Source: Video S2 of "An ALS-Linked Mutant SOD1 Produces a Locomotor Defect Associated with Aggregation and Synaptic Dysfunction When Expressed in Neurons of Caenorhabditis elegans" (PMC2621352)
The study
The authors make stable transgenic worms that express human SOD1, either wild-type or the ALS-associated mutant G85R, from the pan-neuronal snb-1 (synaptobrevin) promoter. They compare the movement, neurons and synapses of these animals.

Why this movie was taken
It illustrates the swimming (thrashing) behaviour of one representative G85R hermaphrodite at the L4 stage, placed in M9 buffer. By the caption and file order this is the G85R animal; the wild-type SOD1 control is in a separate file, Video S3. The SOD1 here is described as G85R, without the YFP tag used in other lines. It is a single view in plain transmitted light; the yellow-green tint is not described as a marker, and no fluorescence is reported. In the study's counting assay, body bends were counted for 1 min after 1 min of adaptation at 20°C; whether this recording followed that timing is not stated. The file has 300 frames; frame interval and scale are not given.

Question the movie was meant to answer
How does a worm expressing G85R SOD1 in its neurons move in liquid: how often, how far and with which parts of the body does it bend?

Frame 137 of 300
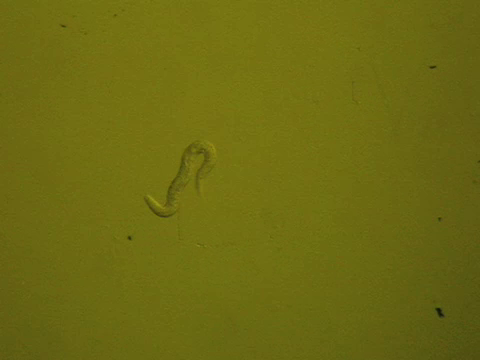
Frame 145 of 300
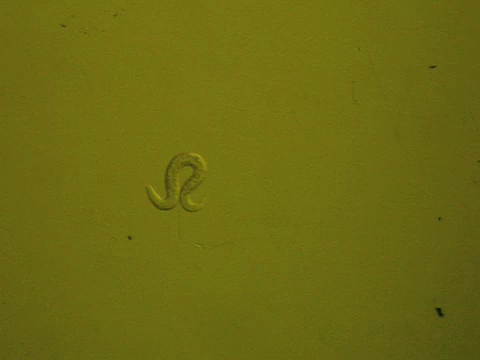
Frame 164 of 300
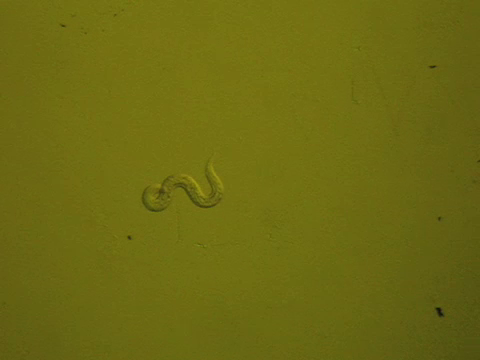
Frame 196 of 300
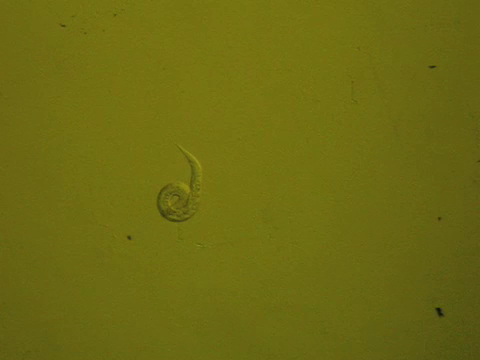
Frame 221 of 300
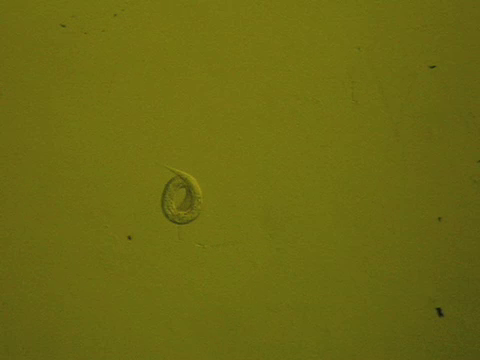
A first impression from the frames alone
Headward bends seem to stop behind the neck, leaving a standing anterior S while the posterior alternates. Seen: in the uncoiled bouts (frames 131-164 and 236-300) the neck always curves to one side and the arch behind it to the other, while the tail repeatedly switches sides. Arches move headward and shallow, but none is seen replacing the neck bend. Established: in ordinary backward undulation each bend runs through to the head, so the neck should reverse every half cycle. Inference: drive may be blocked near the neck, by tonic one-sided head excitation or by poor coupling between A-type units. This refines the notes' statement that bends propagate: they appear to travel only partway, which could explain the poor thrust better than weak muscle would.

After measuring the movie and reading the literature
Tail-started bends stall behind a one-sided neck
In the one filmed worm making ALS-mutant SOD1 in its neurons, bends started near the tail and died out around mid-body in 2 of 2 uncoiled swimming bouts, while the neck never switched sides; whether a healthy worm swimming backward would do the same could not be tested.

The key control is missing: no WTSOD worm was filmed swimming backward, so whether this pattern is abnormal cannot be judged here. What can be judged is whether it is present in this one G85R worm.

A swimming worm normally passes bends along its whole body, so each region should switch sides every half cycle. I fitted the midline in the uncoiled bouts and plotted curvature by position and frame. The neck kept one sign in 54 of 54 frames (116-169) and 69 of 69 (232-300), while the region at 70-85% of body length reversed two and three times. Bends arose near the tail, moved headward and stalled at about 35-50% of body length. In two of two bouts a bend of the neck's sign vanished in mid-body and a new tail-born arch took over from the old one.

Several measurements narrow the claim. The arch behind the neck is not standing: in bout 1 it reversed during the slip, and in bout 2 it weakened from 11.8 to 3.5. The neck itself was nearly straight early in bout 1. The second slip lies where the fits jump between tracks, so it rests on what the frames show by eye. In frames 13-34 the neck was bent to the opposite side of the screen; the worm later turned out of focus, so roll or true switch is undecided. The neck bend also appears continuous with the second coil (by eye), so it may be a held coil rather than a barrier at the neck.

In S3 curvature alternates every 10 frames with 58 reversals at 70-85% of the distance from the anchored end. The free end looks like the head, an inference. Its waves run away from that end, and bending fades toward the anchored end, showing that mechanical restraint alone can quiet part of a worm. S1 was uninformative.

The source paper reports thrash counts, crawling distance and presynaptic weakness; I found no wave or posture analysis. The nearest known result is that ablating A-type motor neurons leaves tail-led waves while slowing or uncoupling the anterior. Coiling accompanies abnormal cholinergic signalling, including in a TDP-43 worm. My preferred description is a one-sided anterior bend ahead of a slow tail-led rhythm. The cause, tonic head drive or poor A-type coupling, is untested, and thrust was not measured. Timed kymographs of many G85R and WTSOD worms during reversals would decide it.

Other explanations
1. Coil residue or head-curvature pulse added to an ordinary body wave, unusually prolonged. About 0.25. For: the neck bend is continuous with coil 2, and it deepens into the coil late in bout 1. Against: it outlasts about one posterior cycle in each bout.
2. Competing forward (head-led) and backward (tail-led) circuits, kinker-like. About 0.2. For: a head bend spreads tailward in frames 13-34; published kinkers have an oscillating head and disorganized, stalled body bends. Against: the neck here does not reverse in 116-169 or 232-300.
3. Ordinary reversal in liquid, where anterior bends may be slow to reverse. Not excluded: no WTSOD reversal was filmed. I give it no number separate from rival 1.
4. Pinning or contact with the dish. About 0.1. For: the worm hardly leaves its place, and S3 shows bends fading toward an anchored end. Against: the G85R head tip sweeps freely.
5. Fit or projection artefact. Under 0.05 for the neck sign; higher for the second slip and tail-tip values.
6. Weak muscle alone. About 0.05: neck curvature reaches -14 to -18, and levamisole sensitivity is reported normal.
Rivals 1, 2 and the best description overlap, so these are not exclusive shares.

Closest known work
PMC5780044 (opened), nearest: anterior A-type motor-neuron ablation leaves reversal waves in mid and posterior body and slows the anterior; mid-body ablation uncouples head oscillation from slow tail-led bends; premotor-interneuron loss gives kinkers. Same: tail-led waves lost or uncoupled in front. Differs: ablation, not misfolded protein; the anterior often still oscillates, whereas here the neck stays one-sided. Left as new: the pattern in one SOD1 G85R swimmer.
PMC10163325 (opened): pan-neuronal snb-1 TDP-43 worms thrash less and coil, linked to cholinergic signalling. Differs: no wave analysis in the passages read.
PMC7986531 (opened in part): GABA mutants alternate slowly in both directions; no static neck in the passages read.
PMC3308959 (opened): G85R follow-up; no match for thrash, coil, posture, backward or bend.
Abstracts only: PMC5030097 (coils as head-curvature pulse plus body wave), PMC5780042 (several rhythm generators in forward locomotion).

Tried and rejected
Plain skeletons took shortcuts across touching bends. The first two midline fits hardly moved from their start; a check timed out. I attributed this to single-precision numerical derivatives; double precision and a larger step cured it. Falsely curled tracks were replaced by hand-restarted fits, and bad segments were excluded by eye before the kymograph. Frame differencing showed no zero-difference frames; an unexplained rise near frame 150 (1.92 against about 1.5) lies inside bout 1, with the same neck sign on both sides. S1 was set aside as too small. My first draft read the bout 2 negative arch values as part of the slip; they fit the opening coil at about frame 232 and this is corrected. No absolute times are used: frame interval and equality of frame rates are unknown.

